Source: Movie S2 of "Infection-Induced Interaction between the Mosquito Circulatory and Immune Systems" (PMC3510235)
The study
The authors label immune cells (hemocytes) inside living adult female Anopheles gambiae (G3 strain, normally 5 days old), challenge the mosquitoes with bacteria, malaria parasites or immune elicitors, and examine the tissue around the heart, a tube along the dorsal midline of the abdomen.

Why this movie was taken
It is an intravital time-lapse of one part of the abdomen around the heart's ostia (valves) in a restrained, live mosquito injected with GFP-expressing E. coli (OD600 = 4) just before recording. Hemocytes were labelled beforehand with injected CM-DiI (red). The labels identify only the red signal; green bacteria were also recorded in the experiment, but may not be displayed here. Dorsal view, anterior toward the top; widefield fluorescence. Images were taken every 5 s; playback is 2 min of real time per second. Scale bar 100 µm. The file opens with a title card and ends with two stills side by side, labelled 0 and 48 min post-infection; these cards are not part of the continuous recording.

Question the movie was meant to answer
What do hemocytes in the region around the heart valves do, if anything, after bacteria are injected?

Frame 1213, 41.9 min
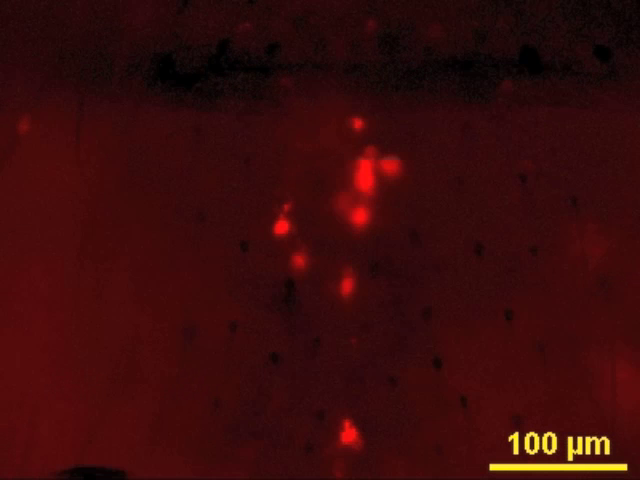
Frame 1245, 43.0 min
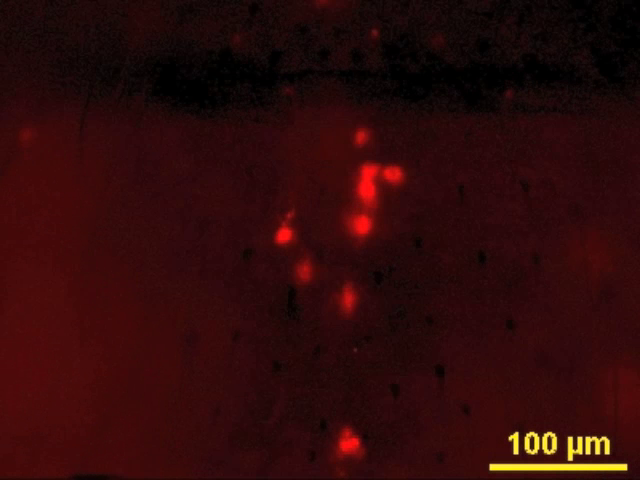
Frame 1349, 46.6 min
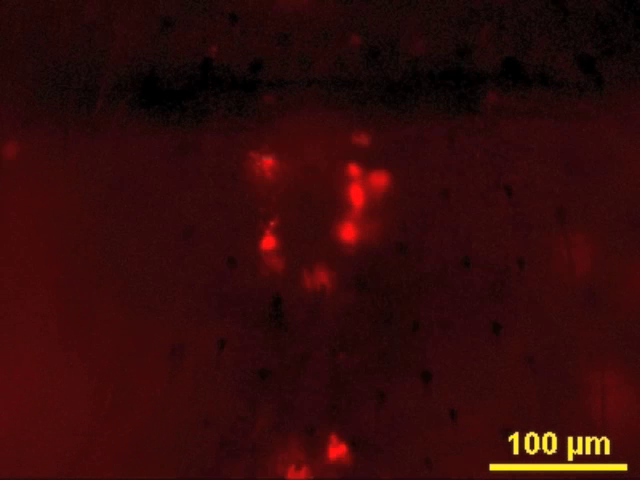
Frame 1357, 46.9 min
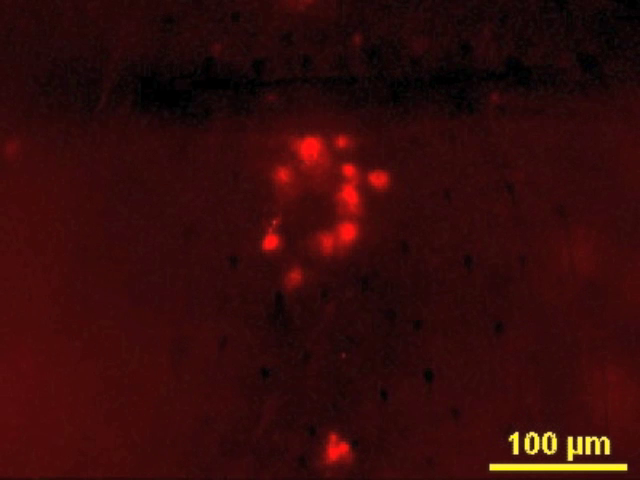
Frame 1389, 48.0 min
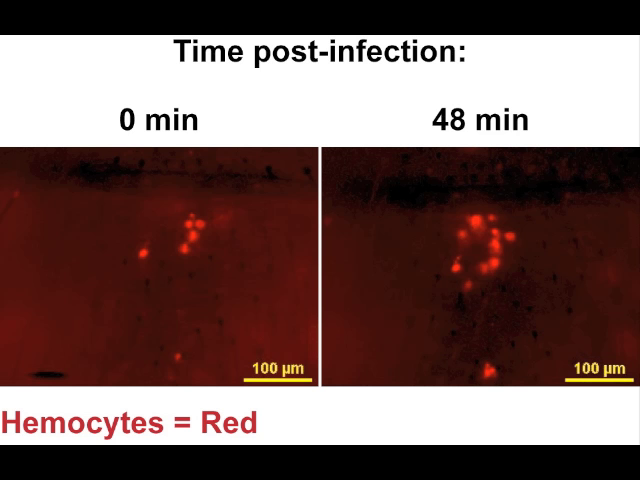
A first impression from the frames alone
An arrived hemocyte seems to relocate forward along the heart to the cluster while its companion stays put. Frames: at 45.2 min the midline cell lies roughly 55 µm behind the cluster's rear cell. At 46.6 min it is granular and nearer, and at 46.9 min a spot sits beside the rear cell. The companion across the midline keeps almost the same offset from the solitary cell (45.2 versus 46.9 min). Inference: if the whole heart wall had slid lengthwise, the companion should have moved as far, so the earlier reading of shared wall motion does not fully explain this. Recruitment may have two steps, landing near the heart and then moving along it toward the valve. A twisting or unevenly contracting heart, or replacement by a different cell, could look the same.

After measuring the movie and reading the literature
A parked immune cell moves to the valve
In one infected mosquito, one of three immune cells that could be followed after settling near the heart sat still for about half an hour, then began swinging widely and within about three minutes ended beside the cell cluster at the heart valve, while its neighbour across the heart stayed put.

What cannot be settled here comes first. The cause of the movement is untested: the movie has no muscle or adhesion label and no inhibitor, I had every third file frame, and only two distinct sampled frames show the final position. The event was seen in one of three late-arriving cells that could be followed, in one animal; cells 3 and 4 did not do it, nor did any cell in the shorter Movie S1.

Within those limits the first reader's observation holds. A hemocyte (M) appeared at the midline behind the valve cluster near frame 943 and stayed until about 1312. Against cuticle marks it only wobbled with the heart: y 299.7 px, SD 5.1, range 289-313. From 1315 its swings widened: the phase-corrected SD was 17.5 px, against at most 3.3 in any earlier window of equal length. Its position then advanced unevenly, and at 1351 and 1354 it lay beside the rear cluster cell, 52 px (38 µm) ahead.

The whole heart wall did not slide. The resident cells moved about 1 px and the companion about 3 px, although the companion had crept 6 µm forward earlier in its stay. After correction for heart phase, M ends 50-54 px too far forward, whereas earlier residuals never passed -5 to +9 px. M's old place emptied and the summed signal of M and the rear cell was roughly conserved. Replacement by another cell remains possible: a large cell arrived at just this moment, and at 1351 the signal gain was only half of that expected.

The wide, reversing swings suggest a loosened cell carried by beat or flow, but active crawling is not excluded. I withdrew dimming as support, because M was similarly dim earlier.

Timing needs care. The supplied minutes count title cards; one 5 s image per live frame gives 60 min, as in Fig 5F-G. M then waited about 31 min and moved in about 3.

The paper already states the general idea: hemocytes bind heart muscle within 100 µm of the ostia and then glide in. M is its cell 2. Fig 5E and 5G end its path where it parked; Fig 5F circles it at the cluster. So the outcome is drawn, while the pause and late move are not described in the passages I read. Related work reports attachment and release of heart hemocytes. What remains new is one timed case in which a settled cell moved again.

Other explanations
1. Shared sliding or twisting of the heart: resident cells moved ~1 px and the companion ~3 px, against 52 px. Local twisting of one wall strip was not measured. About 4%.
2. Replacement in the 1348-1351 gap: a large cell or aggregate (cell 6) is seen at 1345-1348 and lands in front by 1351, so cells were arriving. Against: M had already advanced; total signal did not change much, though an equally bright newcomer would look the same. About 10%.
3. Splice or display artefact: cuticle marks are continuous over 1348-1354; only the held last image repeats. About 1%.
4. Relocation by active crawling: net speed is slow (~0.2-0.4 µm/s) and not excluded. Against: reversals of up to ~60 px between sampled frames before the net shift. About 40% of the relocation case.
5. Push from the passing cell 6: it coincides with the final step only; wide swings began ~2.5 min earlier. Untested.

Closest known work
Nearest: PMC3510235 (opened; source). Same movie, same cell, same idea of adhere then glide to the ostia. Left as new: a timed half-hour pause, followed by wide swings and a late ~38 µm move, in one cell.
PMC6121077 (opened): intravital imaging in An. gambiae; sessile hemocytes on the posterior heart are periodically released into circulation, and it cites similar attachment and detachment in periostial regions (Sigle and Hillyer 2016, not found in the search, not opened). Differs: release, not re-settling nearby.
PMC7688319 (opened, passages): heart aggregation across insects, role of currents; no single-cell relocation in them.
PMC12594744 (opened, passages): hemocyte ablation; no such event in them.
PMC3660217 (opened by search terms): no passage on detachment from tissue or reattachment.
PMC13542457 (abstract only): Pericardin and Lonely heart needed for hemocyte migration to the mosquito heart.

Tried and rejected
- Dimming as evidence of loosening: the phase-matched test looked positive, but M and its companion were about as dim in earlier blocks (1225-1293; M peak 140-147 against 134 late) and their ratio changed little (1.06-1.10 to 0.97). Dropped. Streaky M images also occur before the move (1276, 1285), so streaks alone are not evidence.
- Frame 1318 alone as arrival: M is back at y=298 in 1321.
- Ordinary heart-phase swing: does not cover 11 of 14 late frames.
- Drift or focus: removed by cuticle registration; outliers at 1015, 1039 and 1228 treated as tracking failures and excluded.
- Repeat of the event by cells 3 and 4: none. Cell 3's x position swings with the beat (SD 10-13 px), so only its y is informative.

